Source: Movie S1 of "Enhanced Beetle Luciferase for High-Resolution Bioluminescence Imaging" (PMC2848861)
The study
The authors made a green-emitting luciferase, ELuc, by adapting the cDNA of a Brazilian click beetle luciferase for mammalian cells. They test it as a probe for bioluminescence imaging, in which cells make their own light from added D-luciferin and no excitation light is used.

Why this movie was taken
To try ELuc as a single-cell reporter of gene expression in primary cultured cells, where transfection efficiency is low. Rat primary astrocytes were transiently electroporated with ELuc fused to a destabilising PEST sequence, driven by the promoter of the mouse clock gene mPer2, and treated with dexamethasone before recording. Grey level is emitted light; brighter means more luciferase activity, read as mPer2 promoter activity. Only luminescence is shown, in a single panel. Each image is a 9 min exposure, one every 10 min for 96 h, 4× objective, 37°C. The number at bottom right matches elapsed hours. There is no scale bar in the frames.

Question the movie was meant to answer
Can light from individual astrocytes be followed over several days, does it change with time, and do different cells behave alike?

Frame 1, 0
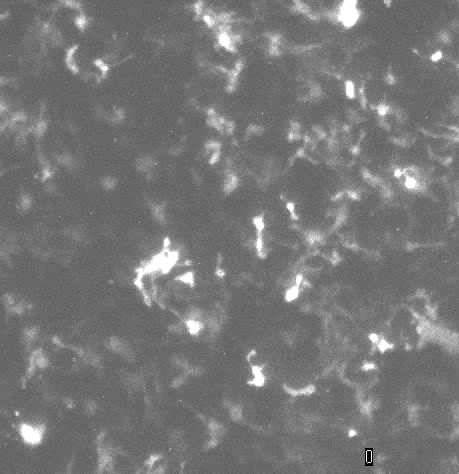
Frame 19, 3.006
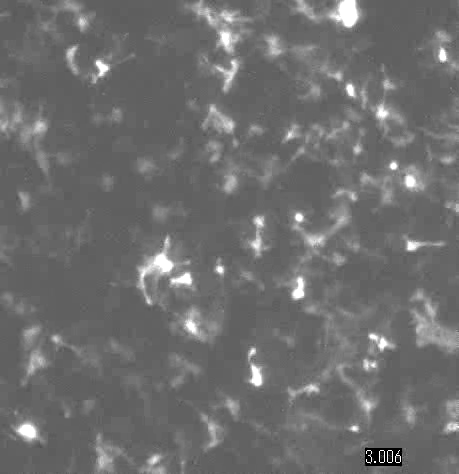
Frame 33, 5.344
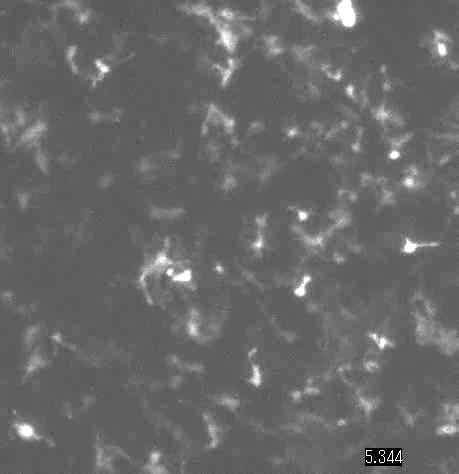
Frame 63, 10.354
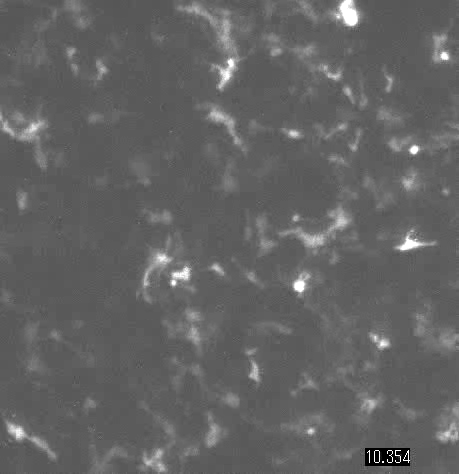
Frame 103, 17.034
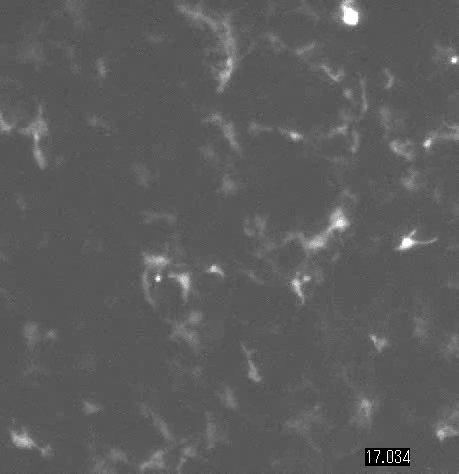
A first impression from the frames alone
The same compact soma-and-process form returns at the same place three times, separated by diffuse phases. Seen: at 0-5 h a bright upright cell with a node above and another below occupies the site where the central cell later stands. It becomes diffuse by about 10-22 h and a compact soma with one straight process at 24.5-36 h. It is a diffuse fan at about 40-53 h and compact again from about 54.8 h. The notes linked only the later two compact phases. After 54 h, soma, process and a dimmer fan are visible together. Inference: one cell may switch repeatedly between spread and compact states, or a compact cell and a fan-shaped cell may overlap, with the compact one switching on and off. The second reading would also explain the very fast brightening at 22.7-24.5 h and the irregular intervals (about 30 h between compact onsets, then a further rise from about 70 h).

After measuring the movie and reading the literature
A glowing cell brightens daily in place
One glowing rat brain support cell that seemed to switch between compact and spread-out shapes is better explained as a cell that stays in place and brightens about once a day, though the dim patch beside it could be a neighbour or part of the same cell.

The test that would decide this, counting nuclei or outlining membranes at the site, cannot be run: the movie shows only reporter light. The available substitute, asking whether the fan and the soma behave independently, gave a mixed answer. All claims concern one site in one movie; the other two movies show different preparations.

The first reader saw one compact form return three times. Two of the three match. The first, at 0-5 h, has two nodes. The upper stays in place through the first trough and seems to become the soma. The lower slides about ten pixels to the right and fades, away from where the later straight process stands, so it was probably another object, though the trough is faint.

The second and third forms are best read as one stationary soma and process that dims and brightens. Soma and process rise and fall together on each of four days (correlation of changes 0.90 to 0.96), and the process stays visible during the diffuse phase. The intervals are not irregular: three peaks at 35.6, 59.1 and 82.2 h and three troughs at 21.0, 46.4 and 69.8 h. The paper reports such rhythms in almost all of 40 cells, boxes this cell in Figure S4B without the fan, and its trace 20 matches in shape, including the near-vertical rise at 53 h (the other traces).

Whether the fan is a neighbour is less certain, about 60%. For it: the fan's changes are unrelated or opposite to the soma's on days 1 and 4 (-0.36, -0.34), it trebled at 47-52 h while the soma barely changed, and its core went the opposite way in 2 of 10 intervals. Against it: it went the same way in 8 of 10, it nearly doubled in the 53 h jump, and it follows the soma better than most distant sites do (only 7 of 41 matched as well in level, 3 of 41 in change). A thin part of the same cell remains possible (about 25%).

Repeated spreading and compacting is about 10% likely. The jump at 53 h is almost all gain (50,160 against 874), but a promoter reporter need not conserve light, so this only weakens it. Over 45 bright sites, compactness followed brightness weakly (median r 0.16) and this site was typical.

The nearest known result is the source paper itself. PMC2915961 describes reporter cells nearing background at trough, and PMC3315561 restricted analysis to cells discriminable from neighbours. What is left as new is a detail of one site. Promoter activity as the cause of the brightness is the paper's assumption, untested here.

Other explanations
(a) The fan is a thin part of the same cell, with no shape switching: about 0.25. For: shared 53 h jump, excess correlation over distant loci. Against: the 2 of 10 opposite intervals and the negative correlation on days 1 and 4.
(b) One cell that repeatedly spreads and compacts: about 0.1. For: same shared changes; a promoter reporter need not conserve light, so the one-sided gains do not exclude it; at 21.5-24.5 h and 69.7-81.5 h the fan dims as the soma brightens, which compaction also predicts. Against: 8 of 10 intervals have no such exchange, including the 53 h jump, where fan and soma brighten together; process persists in the fan phase.
(c) Neither separable: about 0.05, compression or clipping. For: blocky 8-bit movie with saturation. Against: the near-vertical rise at about 53 h is also in the authors' trace 20.
Separate question: the early lower node is a different object that moved off, about 0.7; against, the signal at 16-22 h is only about 17-32 grey levels above background.

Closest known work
PMC2848861 (source, opened): nearest. Same cell and very probably its daily trace. Left over: that the early lower node moves away and that the fan departs from the soma in 2 of 10 intervals; both are details of one site.
PMC2915961 (opened, passages): tracking software; cells near background at the circadian trough defeat threshold tracking; no significant link between circadian phase and motility in a small subset (n=20) of NIH3T3 cells. Same practical problem; different cell type, no overlap analysis.
PMC2758999 (opened, passages): rat and mouse cortical astrocyte Per1/PER2 bioluminescence; dibutyryl-cAMP causes stellation and raises the rhythm. Not spontaneous single-cell switching.
PMC3315561 (opened, passages): six-week single-fibroblast PER2::LUC imaging; analysed only cells clearly discriminable from adjacent cells. Same concern about neighbours; fibroblasts, no shape analysis in the passages read.
PMC4309604 (not opened; abstract only): astrocyte process motility, no clock reporter.

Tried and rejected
Against my reading: fan and soma moved together in 8 of 10 intervals, and the 53 h jump includes the fan (38 to 73), so my earlier statement that it was confined to the soma-process outline is withdrawn. The wide fan box rose slightly at 69.7-81.5 h (43 to 48) while its core fell, so the opposite change depends on the patch chosen.
One-sided gain as proof against spreading: weak, since a promoter reporter need not conserve light and some other loci are equally one-sided. The moving-blob positive control gave gain 7,813 and loss 22,035, a two-sided change, but that blob also dimmed.
NMF as proof of two cells: inconclusive; the 53 h component contains soma and fan.
Compact means bright, across 45 bright loci: median r 0.16, middle half -0.12 to 0.47; this site 0.24, ordinary.
Unusual speed: soma rises 2.7-3.0 fold in 2 h in its main blocks (one edge block 4.2), near the 95th percentile (3.0) of bright blocks.
Soma brightens before process at 2 of 2 onsets (24.55 vs 26.22 h; 53.44 vs 54.11 h): biased by clipping, not interpreted.
Six literature searches gave no report of clock-phased astrocyte shape switching; weak evidence.

